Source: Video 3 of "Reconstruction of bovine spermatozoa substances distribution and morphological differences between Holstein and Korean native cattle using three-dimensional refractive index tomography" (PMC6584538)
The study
The authors use a commercial holotomography microscope (HT-1H, an off-axis interferometer) to image unstained bovine, porcine and mouse sperm, and compare sperm from Holstein and Korean native bulls in shape, volume and dry mass.

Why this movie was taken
It is one of six videos cited to show that the instrument can continuously monitor sperm. The authors class the sperm here as abnormal; Video 1 shows normal bovine sperm for comparison. The species is probably bovine, but this movie's caption does not say so; breed is not given. Sperm were placed in a drop of PBS on a glass slide. There is no stain or fluorescent marker: this is a single grey-scale live view, apparently the raw interferometric camera image, in which fine stripes would be interference fringes. It appears to be a screen recording: a recorder control bar, a cursor with a yellow disc and a small central cross are software overlays, not sample. No clock or scale bar is shown; frame interval is not stated.

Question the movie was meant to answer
How, if at all, do the sperm in this field move over time?

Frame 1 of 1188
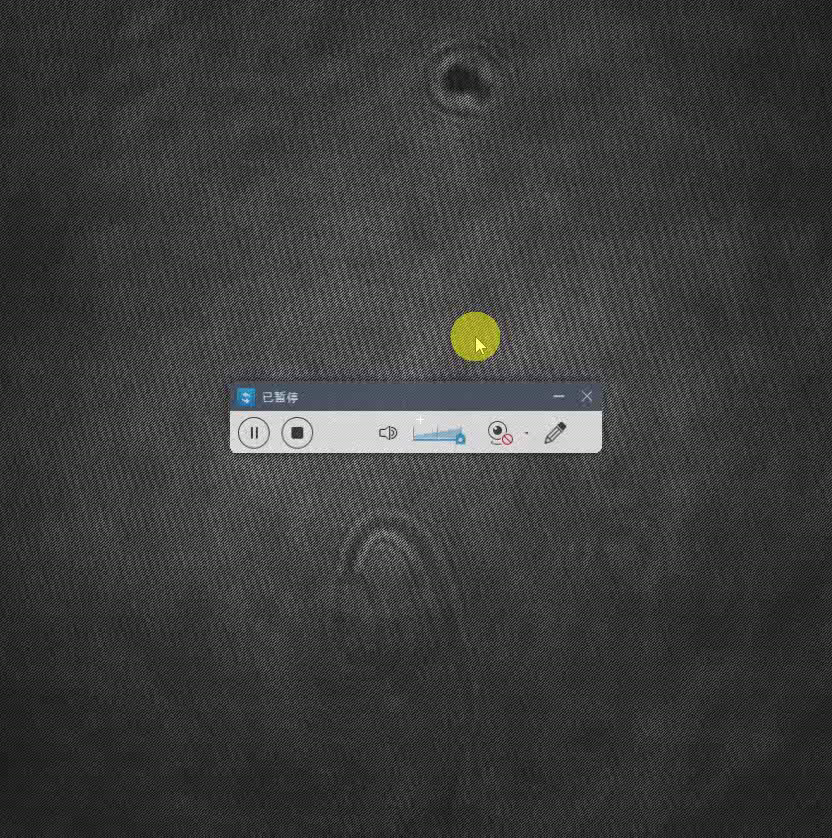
A mammalian sperm is a motile cell stripped to essentials: a flattened head packed with condensed DNA and capped by the acrosome, a midpiece wrapped in mitochondria, and a long flagellum. Inside the flagellum, dynein motors use ATP to slide the microtubule doublets of the 9+2 axoneme. Because sliding is restrained at the base and switches between sides, it becomes bending waves that push the cell forward. In other work, a fixed bend or coil in the tail often spoils this thrust, so a cell may circle, twitch or stay put even with active motors.

The authors class these sperm as abnormal, and the movie asks what movement remains in PBS on glass. Contrast comes from the optical delay of light through dense, unstained cell material.

Here, one sperm is sharply bent: a hairpin arch continues on one side into a long, faint flagellum, while the other limb is short and ends in a faint oval, probably the flattened head seen broad side on. Nested diffraction fringes blur its edge. A separate compact, dense body shows no visible tail and may be a detached head, another cell or debris. A single frame cannot show whether the flagellum is beating.

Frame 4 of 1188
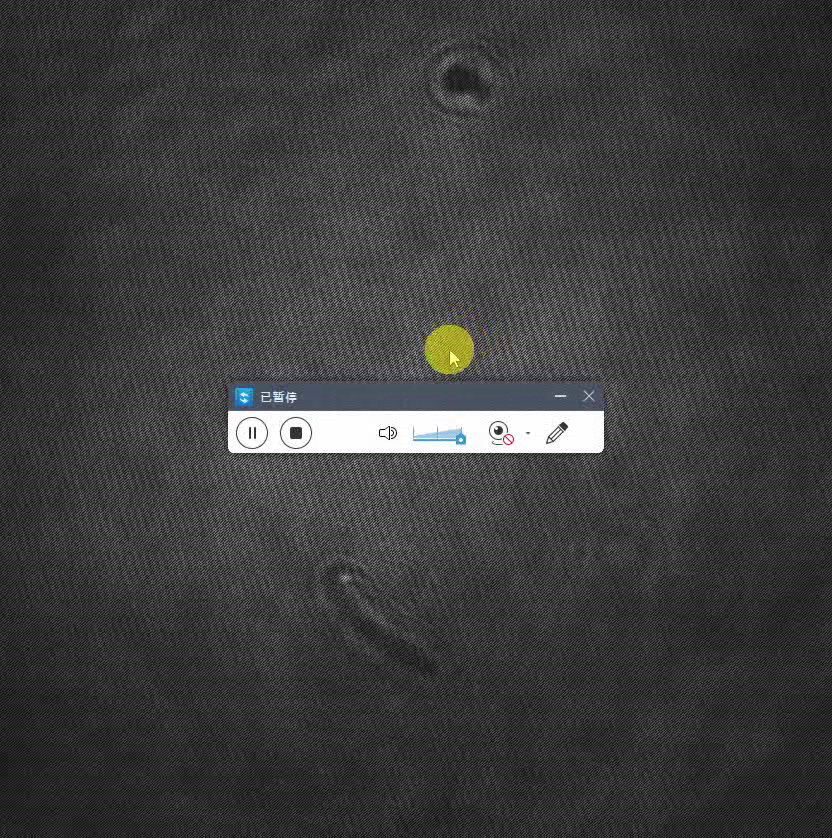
The sperm is moving, and quickly: within three frames it changes orientation or bending while the neighbouring compact body keeps its place and focus. That contrast argues against stage drift, bulk flow or refocusing, and makes an active flagellum the likely source of force. First the broad arch becomes rounder and its long flank fades; then, by the next frame, it gives way to a narrow, oblique rod with a bright tip.

A likely explanation is rolling or tilting. A hairpin-bent cell looks like an arch when its bend lies face-on and like a rod when the bend is seen edge-on, and a flagellum beating partly out of plane can turn it. The flattened, paddle-like head would also look broad in one view and thin in another. A change in tail curvature, or the cell shifting in depth, could also contribute, because defocus fringes change the apparent outline. The flagellum itself is not clear in the rod view, so its beat cannot be followed, and net swimming is not yet shown.

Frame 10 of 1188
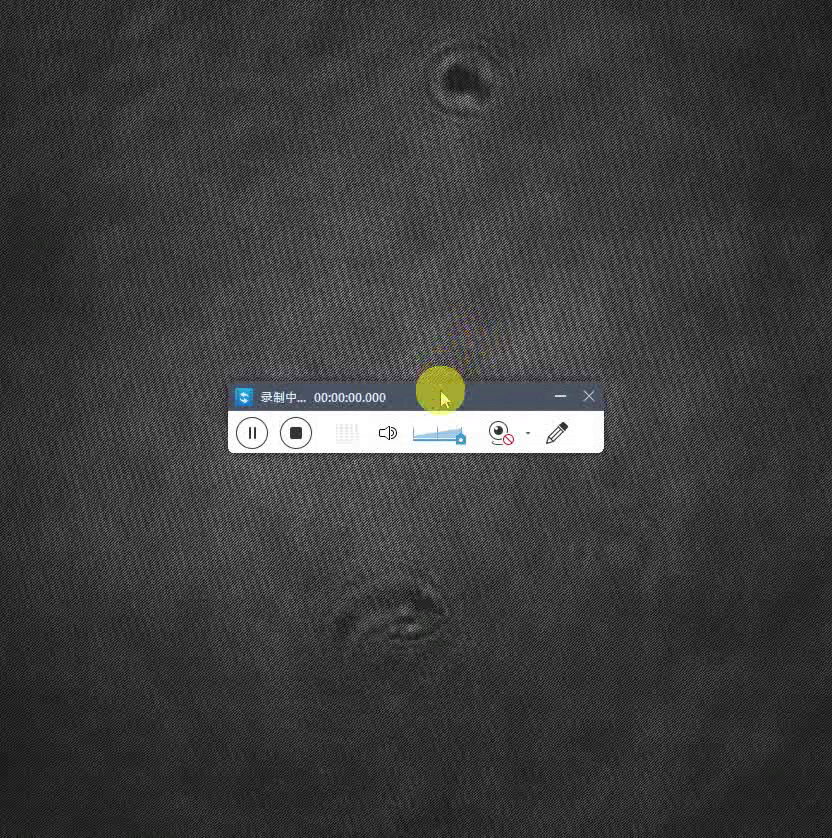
The sperm keeps turning over without getting anywhere. The narrow rod gives way to a broad, low arch lying at a different angle, which then sharpens into a curved outline with bright streaks inside, all over nearly the same spot. The compact body again stays fixed, so the force most likely comes from the cell's own flagellum.

An arch turning into a rod and back into an arch suggests repeated rolling or flexing rather than one passive settling. A rigidly bent cell that rolls would look arched from one side and straight edge-on, so a fixed bend fits. Dynein may be working normally while the bend turns thrust into torque. Alternatively, the cell is partly stuck, since sperm often adhere to bare glass in protein-free PBS.

The outline then barely changes up to the current frame. This may be a recording stall, as the recorder's clock still reads zero, so I can't infer a pause or beat rate.

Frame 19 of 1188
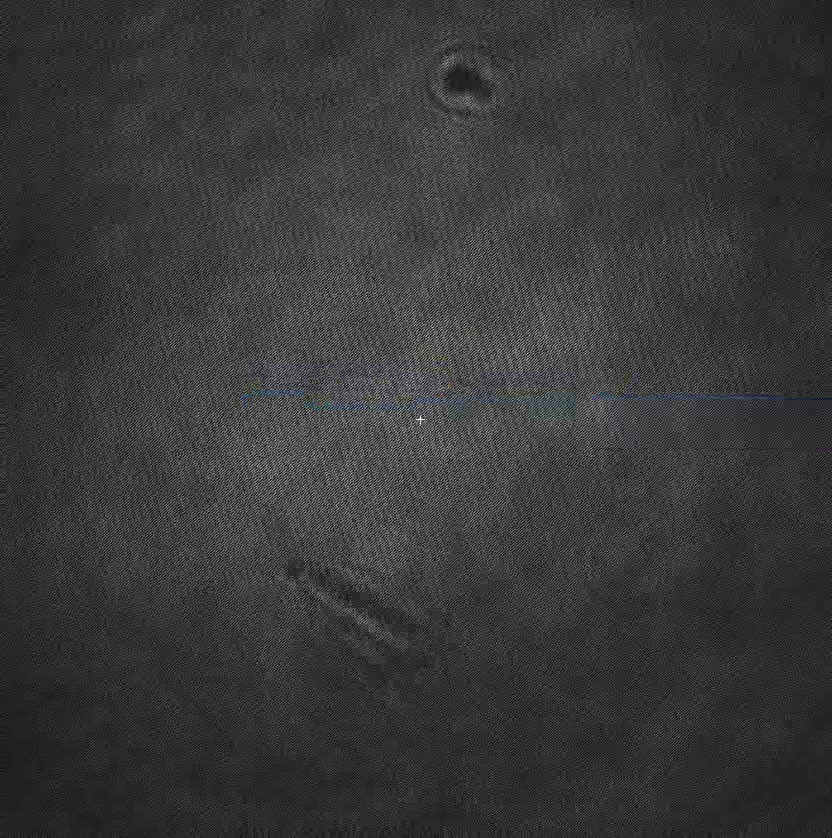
The sperm repeats its turning cycle, which points to sustained motor activity rather than a single twitch or passive settling. The low arch closes into a narrow teardrop with a bright edge, opens into a hairpin with one long limb, broadens into a round arch, then narrows to a curved rod and finally an oblique, straighter rod with a dense knob at one end. The hairpin returns about twelve frames after it first appeared, and the rod follows it in the same order, as expected if one bent cell rolls and shows its bend face-on, then edge-on. That favours a real bend, though active flexing could add to it.

The cell shifts by less than its own visible length and the compact body stays put, so dynein-driven work is probably going mainly into rotation. A tether to the glass remains possible. The recorder clock has jumped from 0 to 0.499 s, which suggests steps of about half a second, too coarse to time a roll or to show a stall.

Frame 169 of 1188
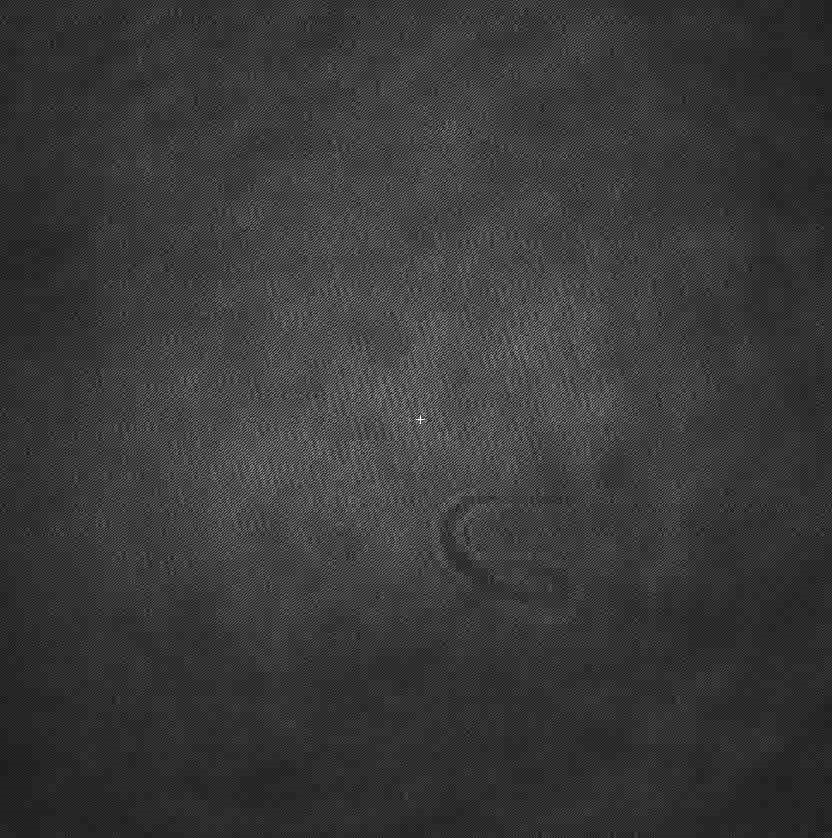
The sperm keeps rolling around its bend, and it is already making slow headway with the bend in front. The stage carries cell, compact body and a faint ring-shaped particle together in several jumps, probably as the operator centres the cell. Measured against the ring, which outlasts the compact body, the sperm still gains nearly one of its own folded lengths by about frame 133. The arch faces forward and the free flagellum trails, as expected if the trailing tail pushes a folded cell, although this stretch alone does not exclude drift.

The views also sort out the parts. Near frame 121 a broad oval is joined to a dense knob; twelve frames later the knob has given way to an open arch, and the oval sits at the end of one limb. The oval is therefore probably the head, and the knob the fold seen edge-on. A long, faint flagellum then trails from the arch, before an open hairpin appears about a quarter turn away. The bend probably lies in the midpiece or proximal tail. No reference spans the last shift, so swimming and stage motion cannot be separated there.

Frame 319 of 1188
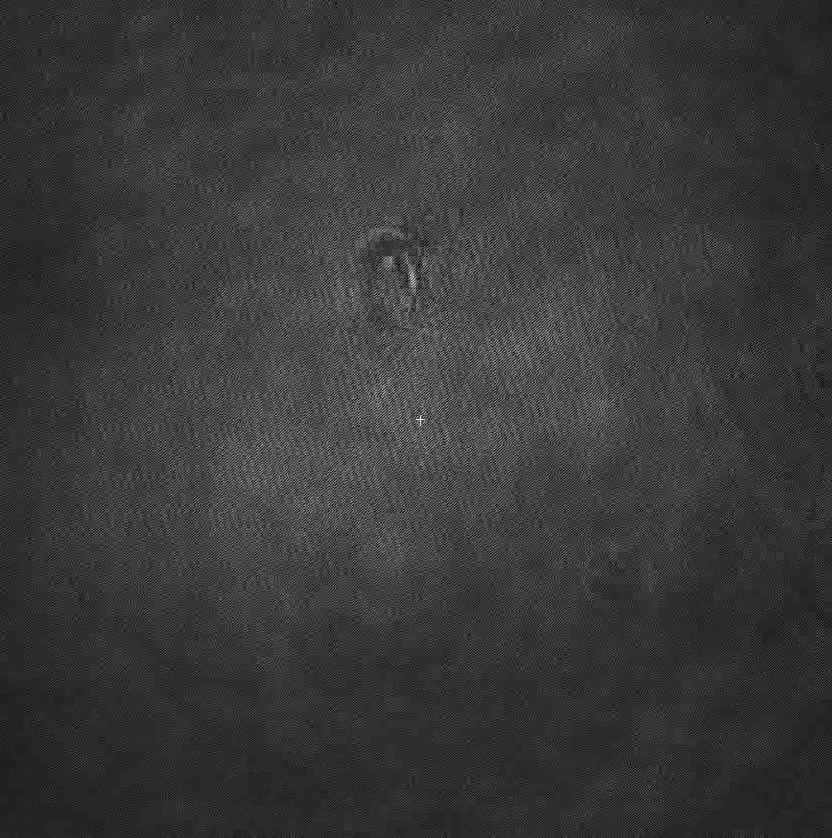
The sperm rolls and travels, fold first, while its free flagellum trails behind. The open hairpin carries a clear oval at the end of one limb, the head, and a thin tail runs from the other limb far past it. Between frames 229 and 241 the fold turns edge-on and shrinks to a dense knob with the tail streaming from the opposite end; it then reopens into loops and ends in a rod with a knob, followed by a tight arch.

The trailing tail points a different way at almost every clear view and is sometimes kinked near the head. That fits a beating principal piece driven by dynein, though rolling of the whole cell changes its apparent direction too, and the views are too sparse to follow a wave.

The largest jump, just after frame 301, is stage movement, because a ring at the field margin jumps as well. Measured against that ring, the sperm still moves about 1.3 folded lengths between frames 193 and 313, in the direction the fold points on average. This makes weak propulsion by the tail likely, although fluid drift is not yet excluded.

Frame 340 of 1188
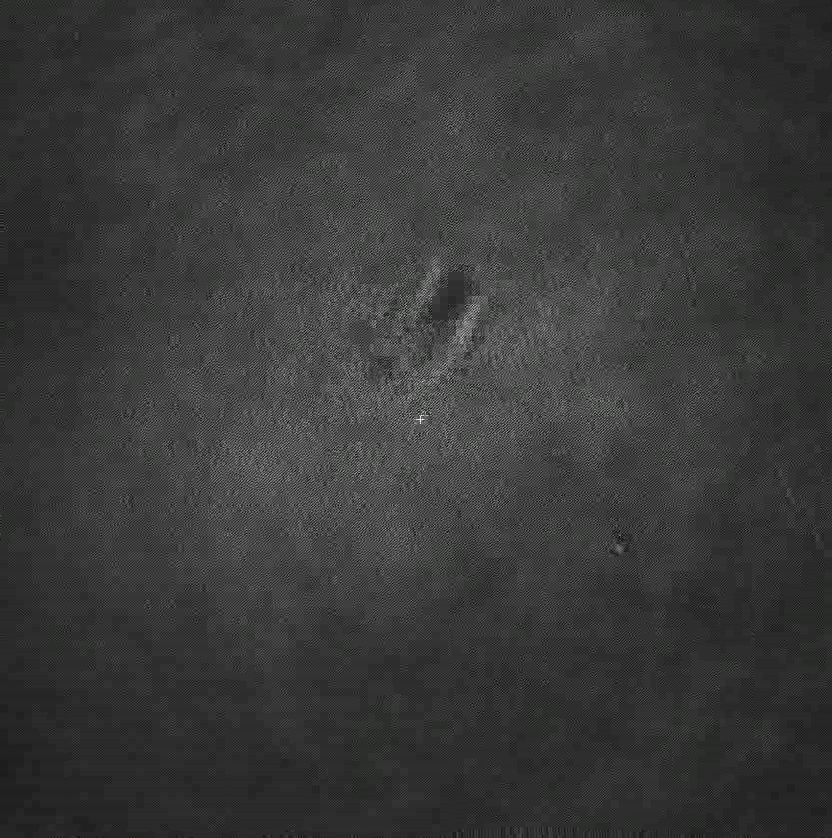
The sperm keeps rolling and wobbling about its line of travel, so its flagellum is probably still active, producing plenty of torque and a little thrust. The arch fades, opens into a broad oval loop, collapses into an oblique rod with dense ends, then shortens into a compact hooked form. The loop is the folded tail seen face-on beside the head, and the rod is its edge-on view; a remnant of the loop beside the rod is probably a compression ghost.

A small neighbouring particle and a thin filament then sharpen together while the sperm spreads into a blurred swirl and then a thick, dark rod. This is best explained by refocusing, so the last apparent thickening is not cell swelling. The sperm lies at a different depth from those objects, perhaps glass-bound, which argues against its whole body lying flat on that surface.

Against the particle, now a usable reference, the sperm moves about a third of its folded length in some twenty frames. That is slow, but it continues the earlier headway rather than being tumbling on the spot.

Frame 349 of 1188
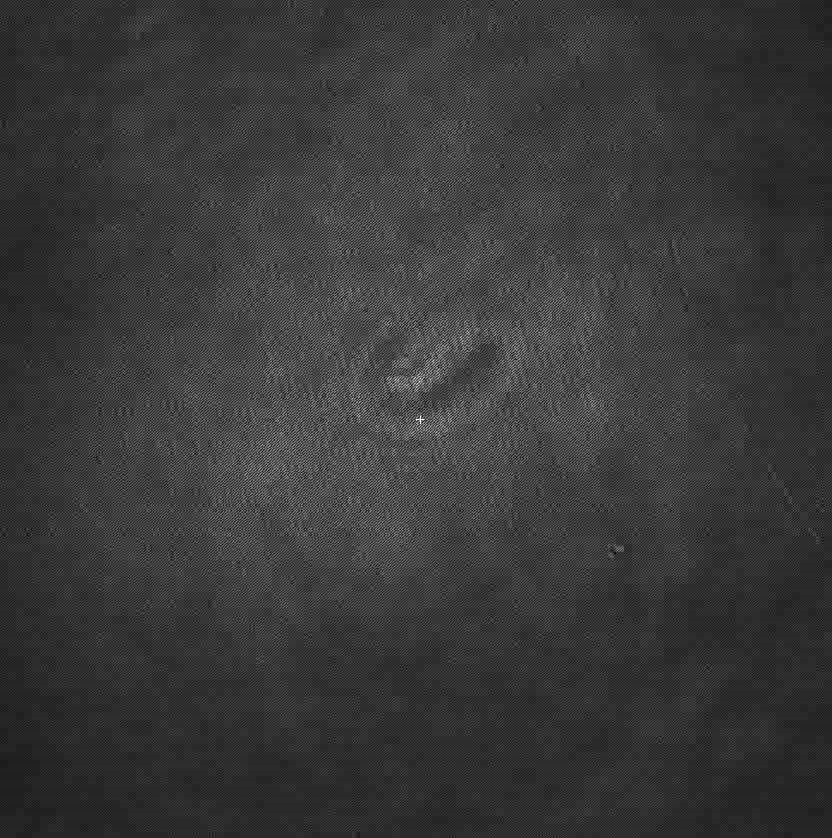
The sperm completes another wobble of its long axis, as expected when an off-axis fold rolls like a skewed propeller. Its thick rod foreshortens through an upright pose, rounds into a tight hook and opens into a thinner rod tilted the opposite way; a broad hairpin with one long and one short limb then returns. The fold swings from one side of the line of travel to the other and comes back to nearly the direction it had about twelve frames earlier. This is therefore a rocking or conical motion rather than a lasting in-plane turn. The same swing occurred in the preceding dozen frames, which suggests a regular roll, although dynein-driven flexing could contribute.

The neighbouring particle barely shifts while the sperm drifts toward it by a little under half its folded length. That is real but slow displacement, probably weak propulsion, and it argues against firm anchoring at a single point near its centre. The filament sharpens again while the sperm's fringes stay broad, supporting their separation in depth.

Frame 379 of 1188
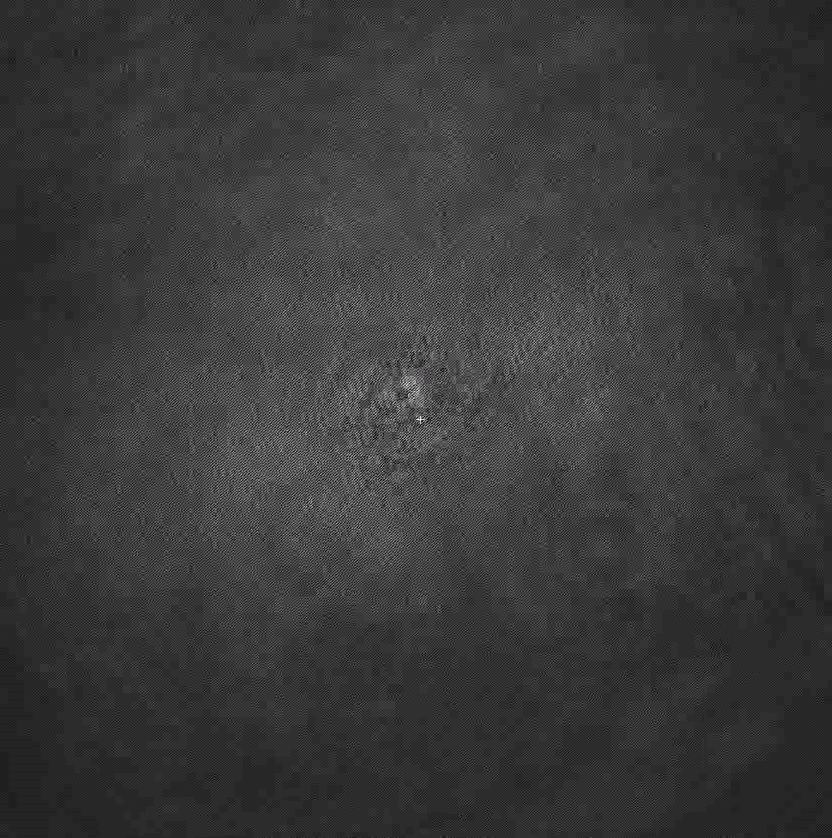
The sperm goes on rolling in three dimensions, at times nearly end-on, so its motors are probably still supplying torque. The hairpin narrows to a thick rod, then reappears as a fainter V tilted the other way. The neighbouring particle next blurs into a ring and the filament loses its sharp line while the sperm gains fine detail. That is best explained by refocusing onto the sperm's depth, and it strengthens the case that the cell lies off the plane of those objects.

The ring then stays similar in size and place, so focus and stage are probably steady, and the later changes belong mainly to the cell. Two separated dense spots give way to a short striped rod, a broad oval, and finally a compact bright core, as expected if a folded cell turns its long axis toward the viewer; flexing could add to this. The cell's offset from the particle also keeps changing the same way, by about a third of a folded length, so the slow headway continues through the rolling.

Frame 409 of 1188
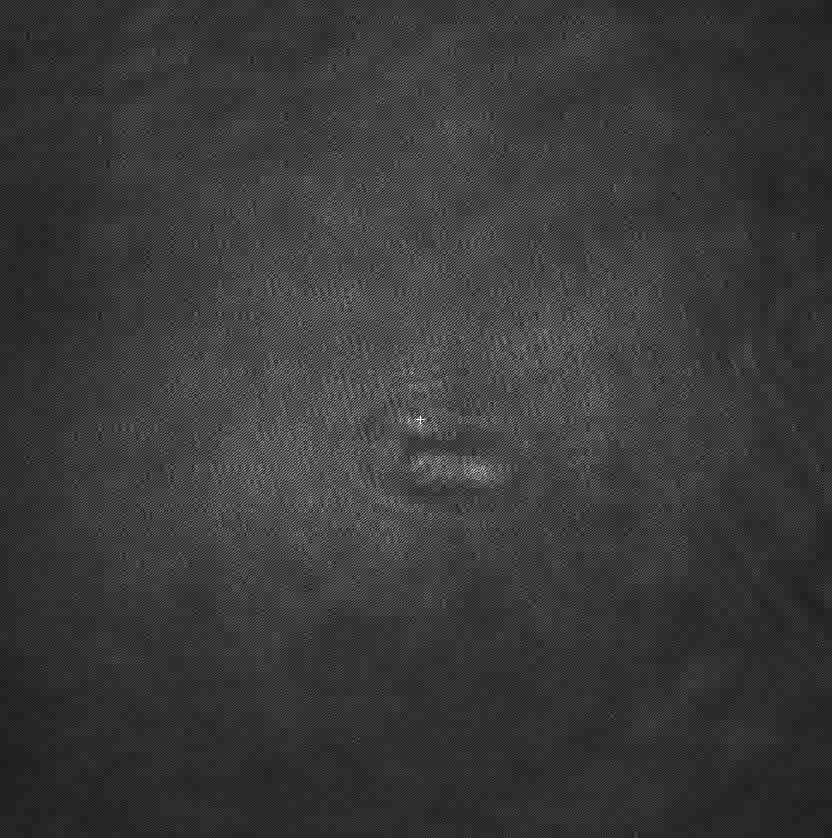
The sperm is still rolling, passing through the same poses again, so its flagellar motors are probably still active after the end-on view. The compact bright core opens into a broad, fringed loop, then sharpens into an oblique rod with a knob at one end and two diverging edges at the other, before shrinking back to a compact core. The neighbouring particle's ring holds its place and similar size through these steps, so stage motion or refocusing is unlikely to explain them. The loop and rod fit face-on and edge-on views of a folded cell, and the knob is probably the fold seen edge-on, though active bending could contribute.

The sperm then becomes a faint oblique bar, an upright bright core and finally a broad, blurred rod lying crosswise, and the ring widens and fades. The focus has changed, so the last apparent thickening need not be a change in the cell. The filament's defocused stripes keep their place meanwhile, so the stage is probably still, and the cell's further shift of about a third of its folded length is its own slow travel.

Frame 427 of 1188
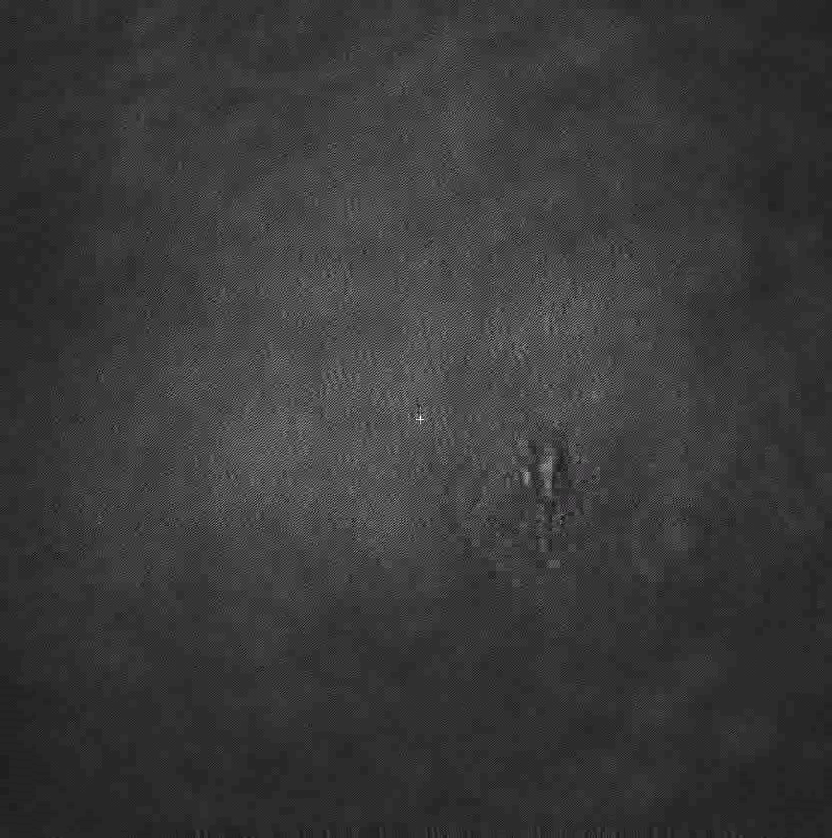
The sperm is still rolling, and it runs through a similar set of poses twice in under two dozen frames, which fits steady dynein-driven torque on a folded cell. The broad crosswise rod becomes a thin upright bar, then a striped form, and shrinks to a compact bright core. A clear hairpin follows, with a pale head beside the looped tail, then an upright edge, and a short, dense upright core ends the interval. The core probably marks the folded cell turned nearly end-on; the loop persisting beside the upright edge is probably a compression ghost.

The cell appears to jump sideways while the filament's stripes stay put, but the stripes are probably just not refreshed between full frames: by the next clear view they have gone and the particle's ring has shifted, so the stage moved. Measured against that ring, the sperm advances only about a third of its folded length. This is the same slow headway as before, added to much faster rolling.

